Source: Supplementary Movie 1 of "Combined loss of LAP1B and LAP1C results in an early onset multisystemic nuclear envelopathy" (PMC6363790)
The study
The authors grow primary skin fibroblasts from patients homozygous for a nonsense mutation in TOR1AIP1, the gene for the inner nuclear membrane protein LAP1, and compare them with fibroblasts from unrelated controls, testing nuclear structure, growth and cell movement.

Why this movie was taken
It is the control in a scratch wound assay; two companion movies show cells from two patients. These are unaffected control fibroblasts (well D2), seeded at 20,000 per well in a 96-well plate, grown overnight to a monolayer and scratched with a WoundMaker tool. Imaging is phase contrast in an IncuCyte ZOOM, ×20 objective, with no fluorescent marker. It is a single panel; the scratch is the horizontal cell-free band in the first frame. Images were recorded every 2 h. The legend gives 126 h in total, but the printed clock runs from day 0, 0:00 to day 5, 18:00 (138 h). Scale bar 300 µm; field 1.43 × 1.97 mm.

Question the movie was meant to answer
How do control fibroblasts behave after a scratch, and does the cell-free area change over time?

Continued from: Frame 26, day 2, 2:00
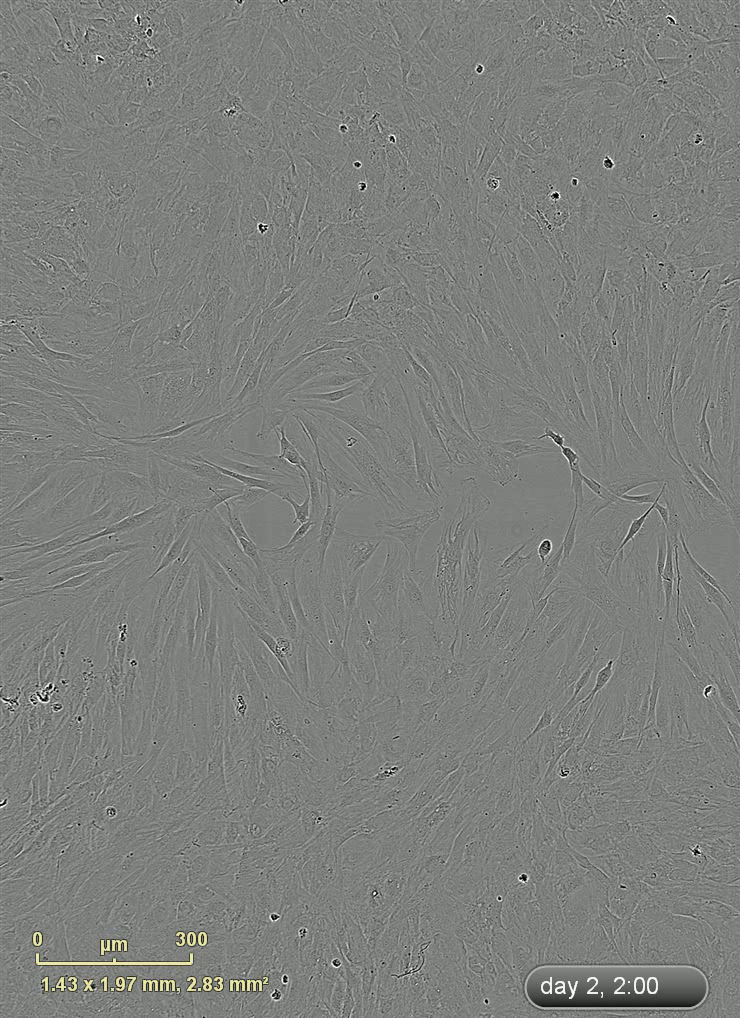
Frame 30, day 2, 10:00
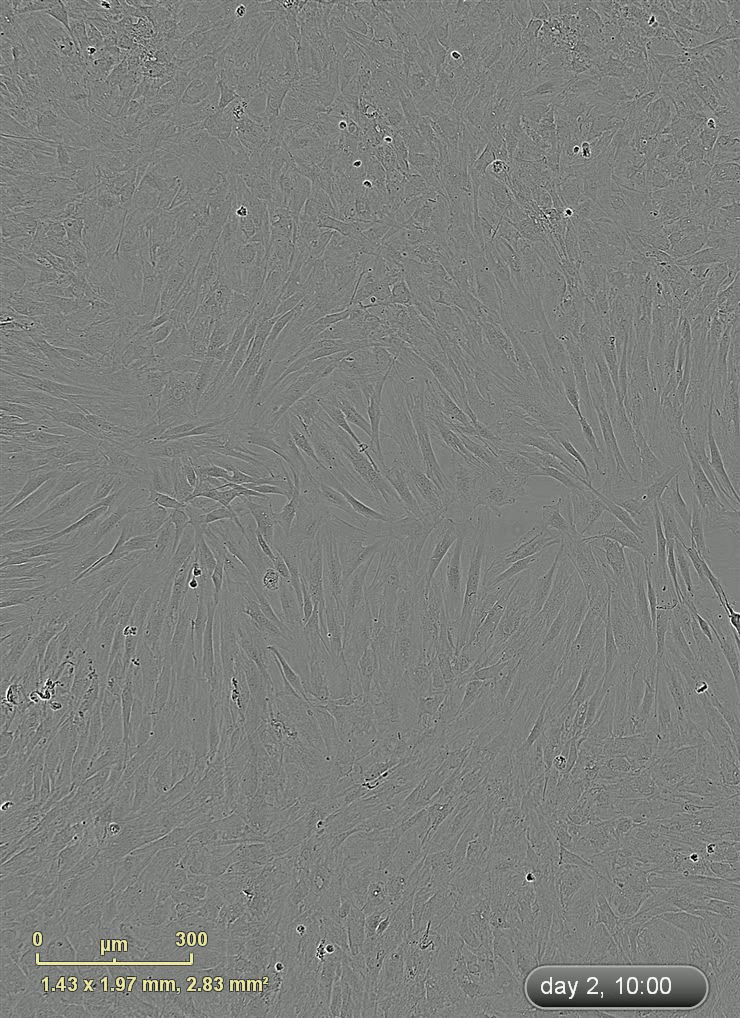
The control fibroblasts have almost completed closure, with only small clearings still apparent along the line where the sheets met and at the far side of the field. The stubborn pocket kept a smooth, concave rim at 4:00, but had roughly halved in width by 6:00 and was nearly filled by 8:00. Elongated cells entered and crossed it at different angles, so rim cells regained protrusion into the space rather than the rim only tightening evenly. The crisscrossing, perhaps overlapping cells suggest that contact does not strictly stop their movement.

Division probably helps the final filling. Two joined, thick refractile cells appeared beside the seam at 8:00 and had lost that form by 10:00, as expected of daughters respreading. A smaller refractile pair near the closing pocket followed the same course.

The granular rounded cell has moved about 125 µm toward the former gap, while nearby debris stayed put. It may be migrating or carried by neighbours, so my earlier reading of stress or death is less secure.

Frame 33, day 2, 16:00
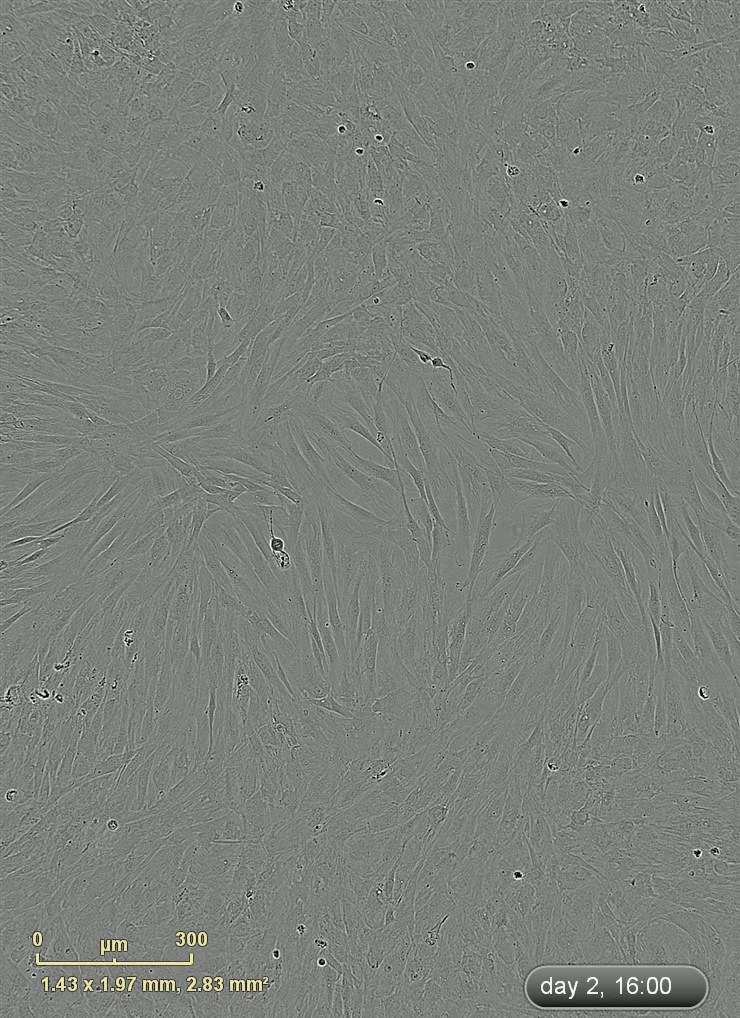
The control fibroblasts have essentially completed closure and now appear to be moving from filling space to rebuilding a continuous layer. Only about 4% of the starting open width is left. The clear opening at the far side is occupied by cells, and what remains is mainly one smooth patch, less than about 100 µm across, in the middle of the seam, which is either bare or covered by a very thin cell. The seam is still a looser region of long spindles. Cells there fan out from two convergence points rather than lying in one direction, probably because opposing streams met at different angles and aligned by contact.

Division probably continues after contact. A refractile pair in the lower sheet respread by 12:00. A cell rounded at 12:00 above the seam was followed by small elongated cells by 14:00, two joined refractile cells stood near the far side at 14:00, and joined, thick cells appear above the seam at 16:00. These fit mitosis, although contraction is possible for single rounded cells.

The granular cell stayed nearly still until 14:00, then shifted about 50 µm toward the seam as a refractile neighbour with a long process appeared against it. Being pulled or carried is plausible; its fate remains unclear.

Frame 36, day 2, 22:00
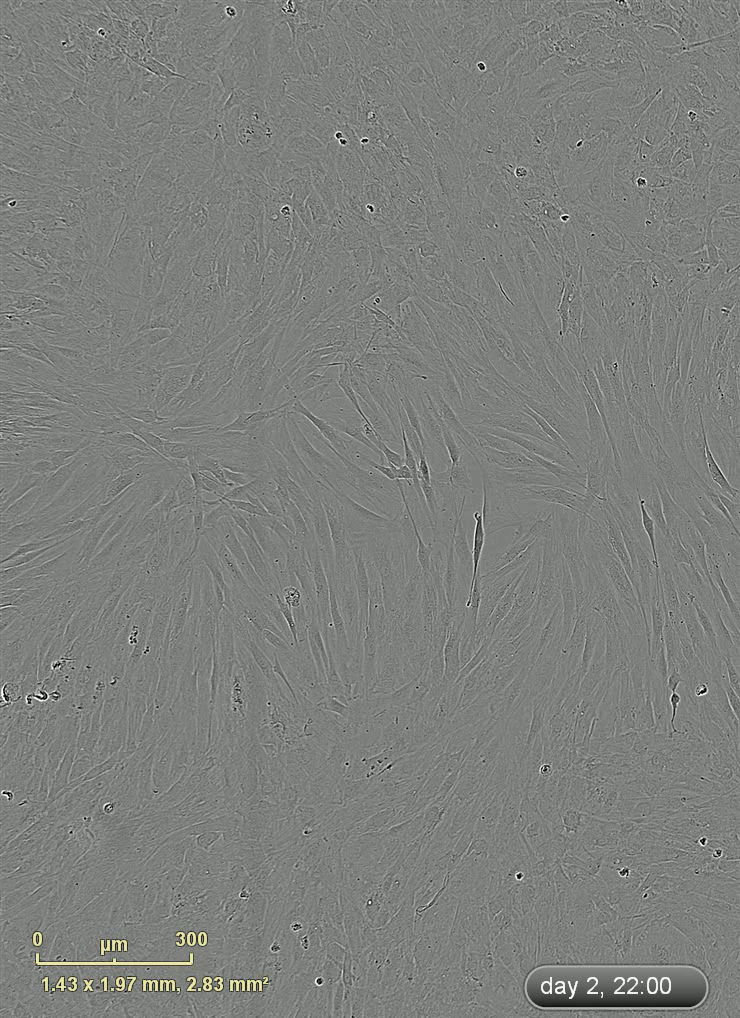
The control fibroblasts hold the wound closed and are now mostly turning within the new layer rather than advancing. The two fans keep their convergence points while individual spindles between them regroup within 2 h. Confluent fibroblasts generally align by contact, like close-packed rods, and streams meeting at different angles can leave such misaligned points that outlast the movement of single cells. Smooth patches persist at the seam, perhaps very flat cells or small bare areas.

The joined, thick cells above the seam lost that form by 18:00, which again fits daughters respreading. A long spindle at the seam is newly thick and refractile at 22:00, so it may be contracting or starting to round.

The granular body's refractile neighbour is gone by 18:00, when a thin process links the body to a small cell nearer the seam. The body then moves about 75 µm back, away from the seam, over the interval. This reversal, from one cell contact to another, favours passive carrying over directed migration.

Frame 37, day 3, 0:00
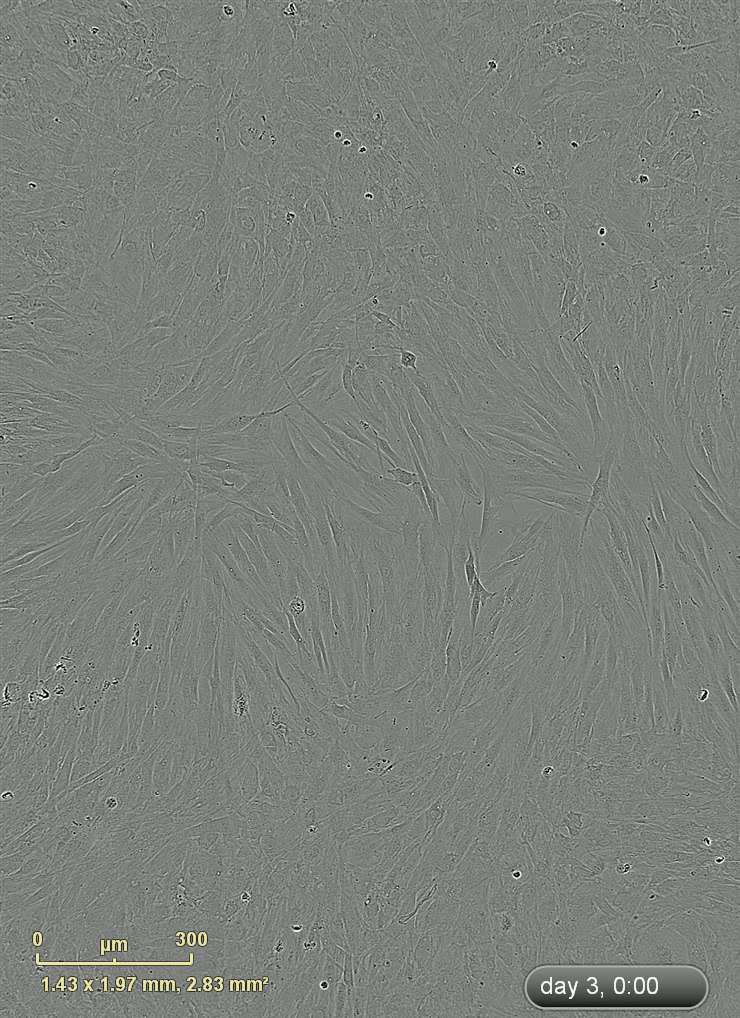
The control fibroblasts keep the wound closed and continue to remodel the seam, probably through division as well as local rearrangement. The long spindle that had become thick and refractile at 22:00 is replaced by what look like two shorter, compact cells, end to end in nearly the same place, the lower one with short side processes. This fits division followed by early respreading, although no rounded stage was caught and contraction beside a neighbour remains possible.

Above the seam, another cell is newly compact and angular, so it may be contracting or starting to round. Several thick spindles have flattened or thinned, showing that such thickening is often transient. A cell at one fan's convergence point now stands out with processes in different directions, while the fan pattern itself persists.

The granular body shifts only about 20 µm farther from the seam and still touches an elongated cell, which remains compatible with passive carrying. Most debris in the lower sheet stays put.

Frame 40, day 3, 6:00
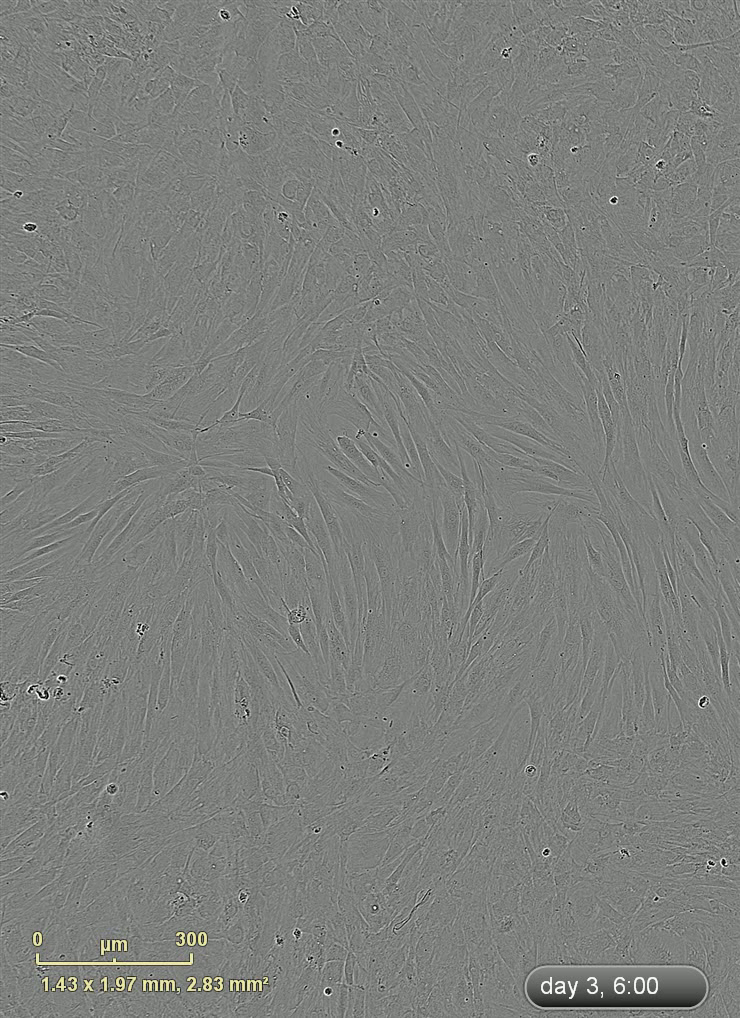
The control fibroblasts keep dividing inside the closed layer, so contact has not yet stopped proliferation. Near one fan's convergence point, a long spindle is replaced at 4:00 by two touching refractile spheres that still hold a long process. By 6:00 two angular cells lie side by side there, probably daughters respreading. The cell noted at the other convergence point rounded at 2:00 while keeping thin processes, probably retraction fibres that anchor it during mitosis. By 4:00 two small cells lie in line above and below that spot. Two more cells, each round only at 4:00, have respread by 6:00, and at least one may have divided.

The two compact cells at the seam lengthened into spindles, strengthening the division reading. Both fans persist as individual cells divide and regroup, so alignment with neighbours probably guides respreading cells back into the pattern.

The granular body moves only about 20 µm, still touching a small cell. The wound stays closed.

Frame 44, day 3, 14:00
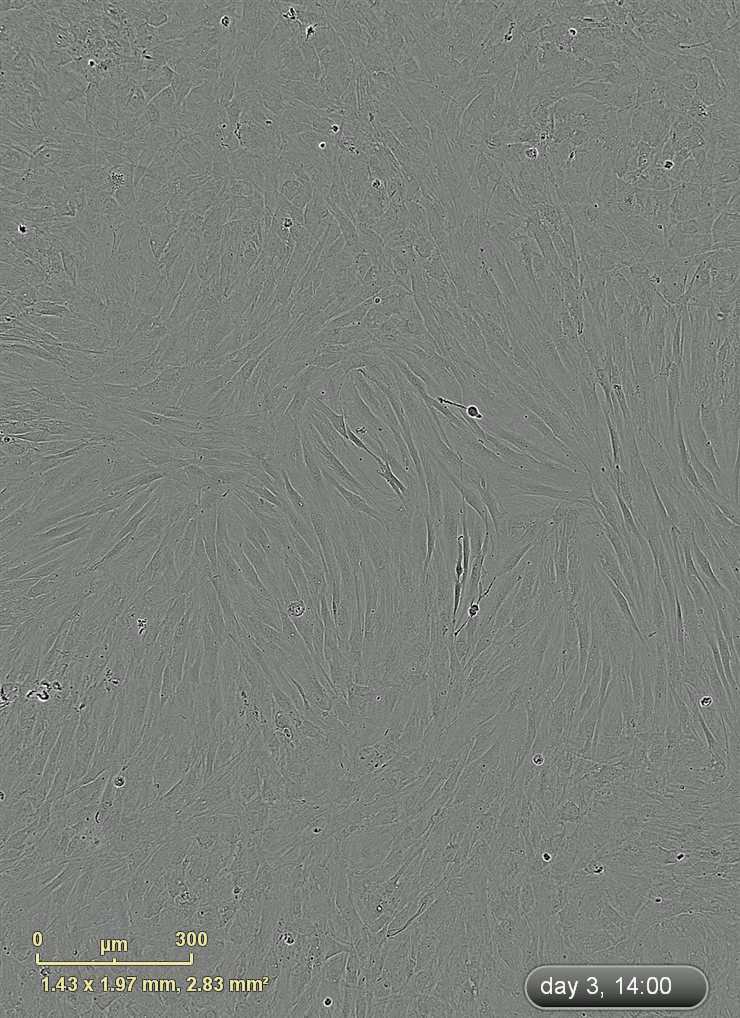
The control fibroblasts keep dividing and reshaping inside the closed layer, while the larger alignment pattern holds. Beside the convergence point of one fan, two touching, thick refractile cells appear at 8:00 where none stood out at 6:00. By 10:00 only small spindles lie there, as expected of daughters respreading. Another joined pair stands near the far side of the seam at 10:00 and a third in the lower sheet at 12:00, each visible in a single frame, so division goes on well after contact. The star-shaped cell above the first pair had already flattened by 8:00.

At 14:00, two other cells within the seam are newly rounded but keep long processes, and a neighbouring spindle is thick and refractile. The rounded cells may be entering mitosis, with incompletely withdrawn arms still anchoring them, or strongly contracting.

The fans persist, so neighbour alignment probably keeps orienting cells as individuals turn over within them.

The granular body shifts by no more than about 10 µm, while the cell that touched it becomes indistinct. Stillness without an obvious partner fits passive carrying.

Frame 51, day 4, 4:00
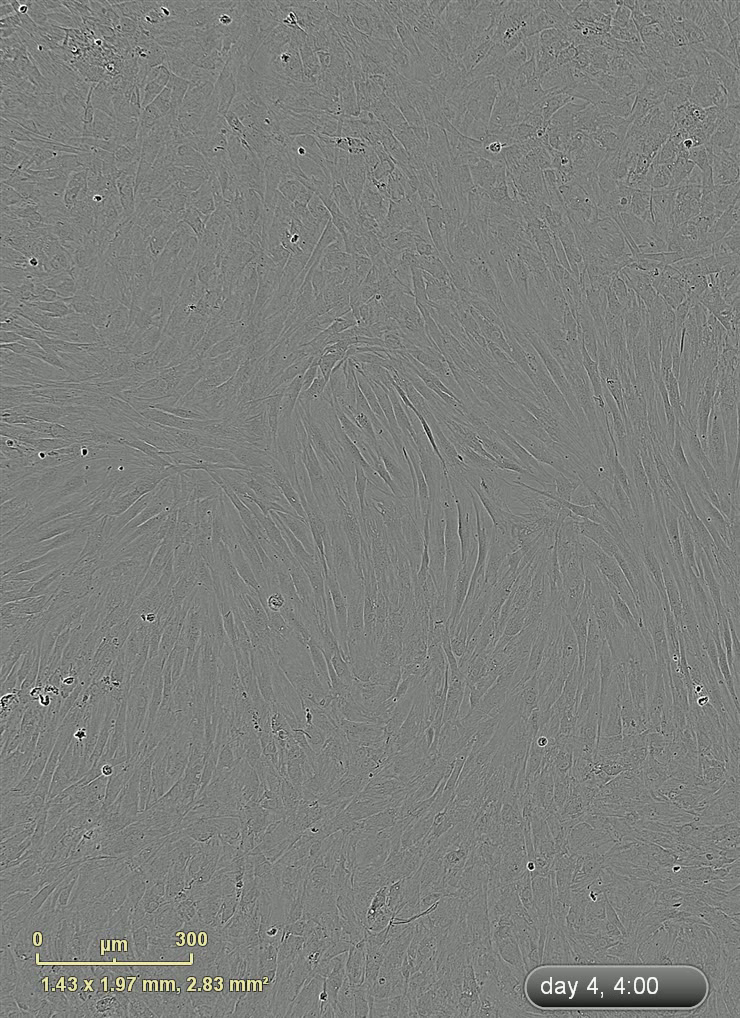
The control fibroblasts keep the wound closed, and division becomes rare. Of the two rounded cells with long processes, the upper one is replaced by 16:00 by thick, ragged spindle material where it lay, while the lower one has lost its rounded form, so both were probably viable. Early respreading after division fits the upper cell, but daughters are not separable. One clear pair of touching spheres appears near the far side at 18:00 and is gone by 20:00. From 20:00 to 4:00 no rounded pair appears anywhere in the layer, as expected if crowding is slowing proliferation, though loss of nutrients could do the same.

The alignment pattern also sharpens. Over the place where the large clump of displaced cells spread on the first day, cells form a clear arch around converging spindles, while the fan toward the closed side persists. The fan toward the far side loses its definite apex as cells cross it at several angles, probably because neighbours aligned around it and left only a small, poorly ordered patch. In other fibroblast layers, cell speed falls sharply at high density, so the pattern changes slowly (PMC10372565).

The granular body shifts about 25 µm sideways by 18:00, holds until 0:00, then moves about 30 µm by 4:00. A small star-shaped refractile body appears in the lower sheet at 0:00 and persists to 4:00, favouring dying material over mitosis.

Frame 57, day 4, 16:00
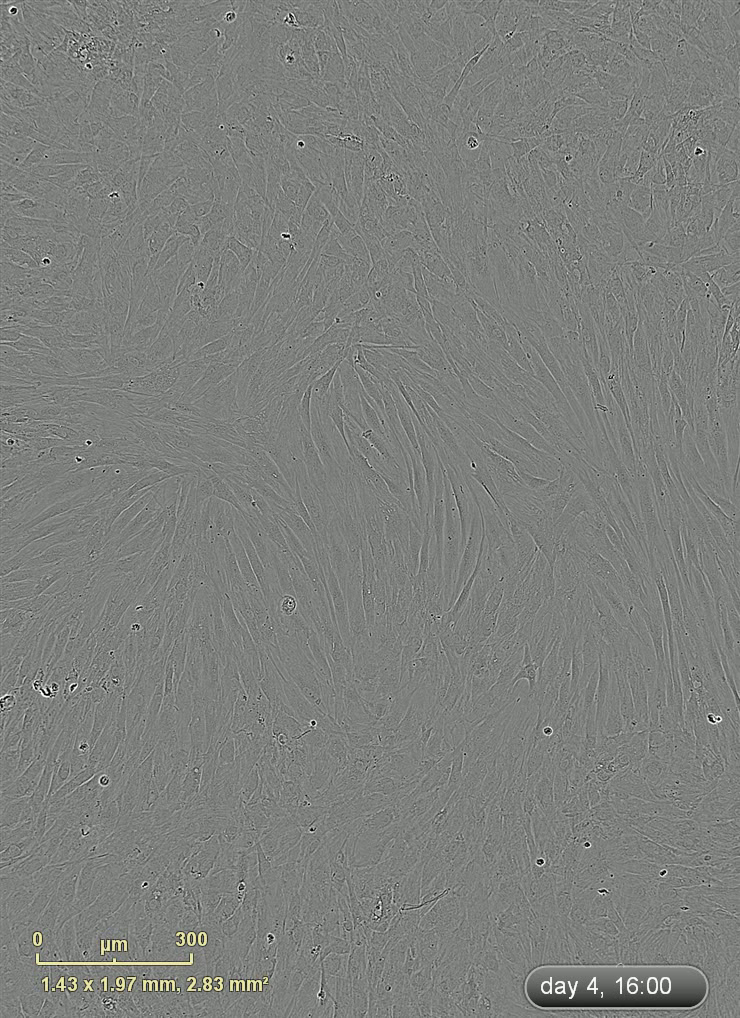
The control fibroblasts keep the wound closed, and the repaired layer now mostly maintains its arrangement. Both fans persist over 12 h while individual spindles thicken and thin again; at the sheet's edge, one stays thick from about 6:00 to 12:00 without becoming round, then flattens. That favours transient contraction or height change over mitosis. No clear rounded pairs appear in the seam, strengthening the suggestion that crowding is slowing division, although brief mitoses could fall between frames.

In the lower sheet, a cell newly thick at 8:00 looks ragged by 12:00 and then spreads into a star shape with several processes by 16:00. It is probably viable, respreading after contraction or an unseen division, with no neighbour alignment yet imposed on it.

The granular body shifts about 25 µm by 8:00 and then hardly moves. The small star-shaped refractile body stays put until at least 12:00, further favouring dying material over mitosis.

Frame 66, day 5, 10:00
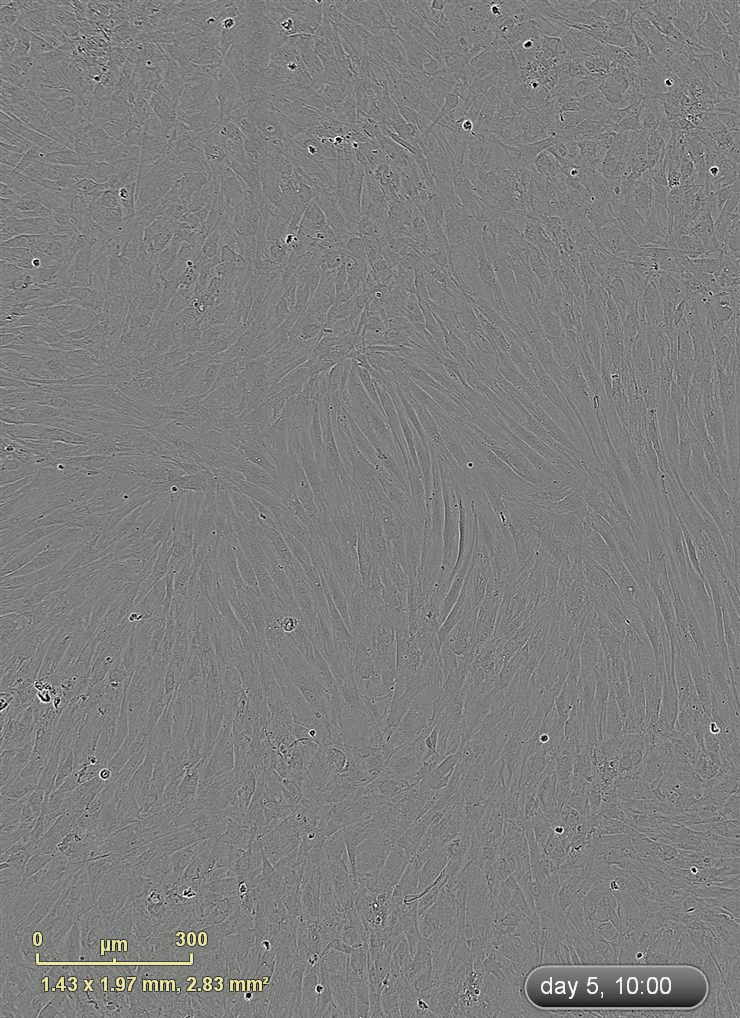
The control fibroblasts keep the wound closed over another 18 h, and the repaired layer is now close to a steady state. Both fans keep their convergence points with little drift, although spindles inside them flatten and others stay thick, so the alignment pattern outlasts changes in single cells. No clear rounded pairs stand out at the seam, which again fits crowding slowing division, though brief mitoses could fall between frames. The star-shaped cell in the lower sheet no longer stands out by 10:00, probably because it has flattened among its neighbours.

Deeper in the lower sheet, a spindle thick at 22:00 and 0:00 has flattened by 4:00, favouring transient contraction. Granular patches become conspicuous there by 8:00 and remain at 10:00. They may be stressed or degenerating cells, or collected debris.

The granular body shifts about 35 µm away from the seam overall. By 10:00 it is smaller and more ragged, which again makes degeneration plausible, although a changed shape alone does not prove death.

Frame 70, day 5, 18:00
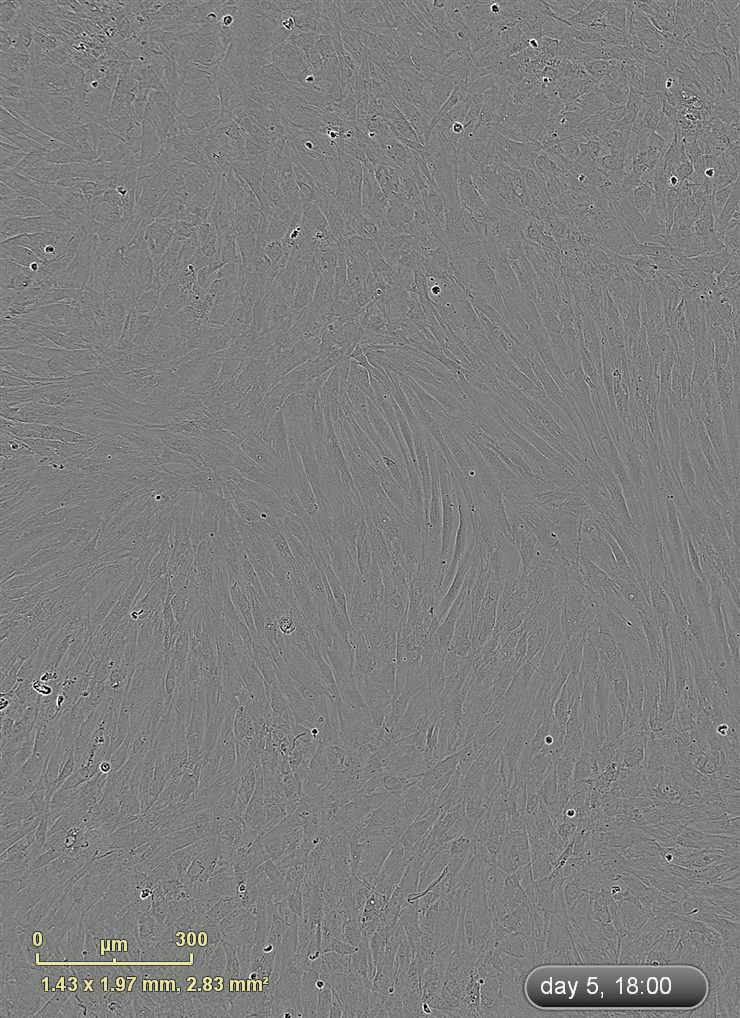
The control fibroblasts end the recording as a closed, densely aligned layer in which individual cells still shift while the overall pattern holds. Both remaining fans keep their convergence points, and the thick spindles beside the upper fan remain thick without rounding, as expected of contractile cells under steady tension. No clear rounded pairs stand out. One small refractile sphere appears above the seam only at 18:00, so rounding for division and a loose or dying cell both remain possible.

In the lower sheet, granules from one compact patch spread into a line parallel to nearby spindles, and two refractile bodies shift about 40 and 55 µm in 8 h while most others barely move. Cells probably drag or carry this material, so the layer is not frozen. The granular body hardly moves and regains a rounder outline by 12:00, which weakens my reading of its raggedness as degeneration.

Overall, these cells closed the gap in roughly 60-70 h by migration, probably helped by division, and kept it closed. This well alone cannot show whether LAP1 loss alters this.

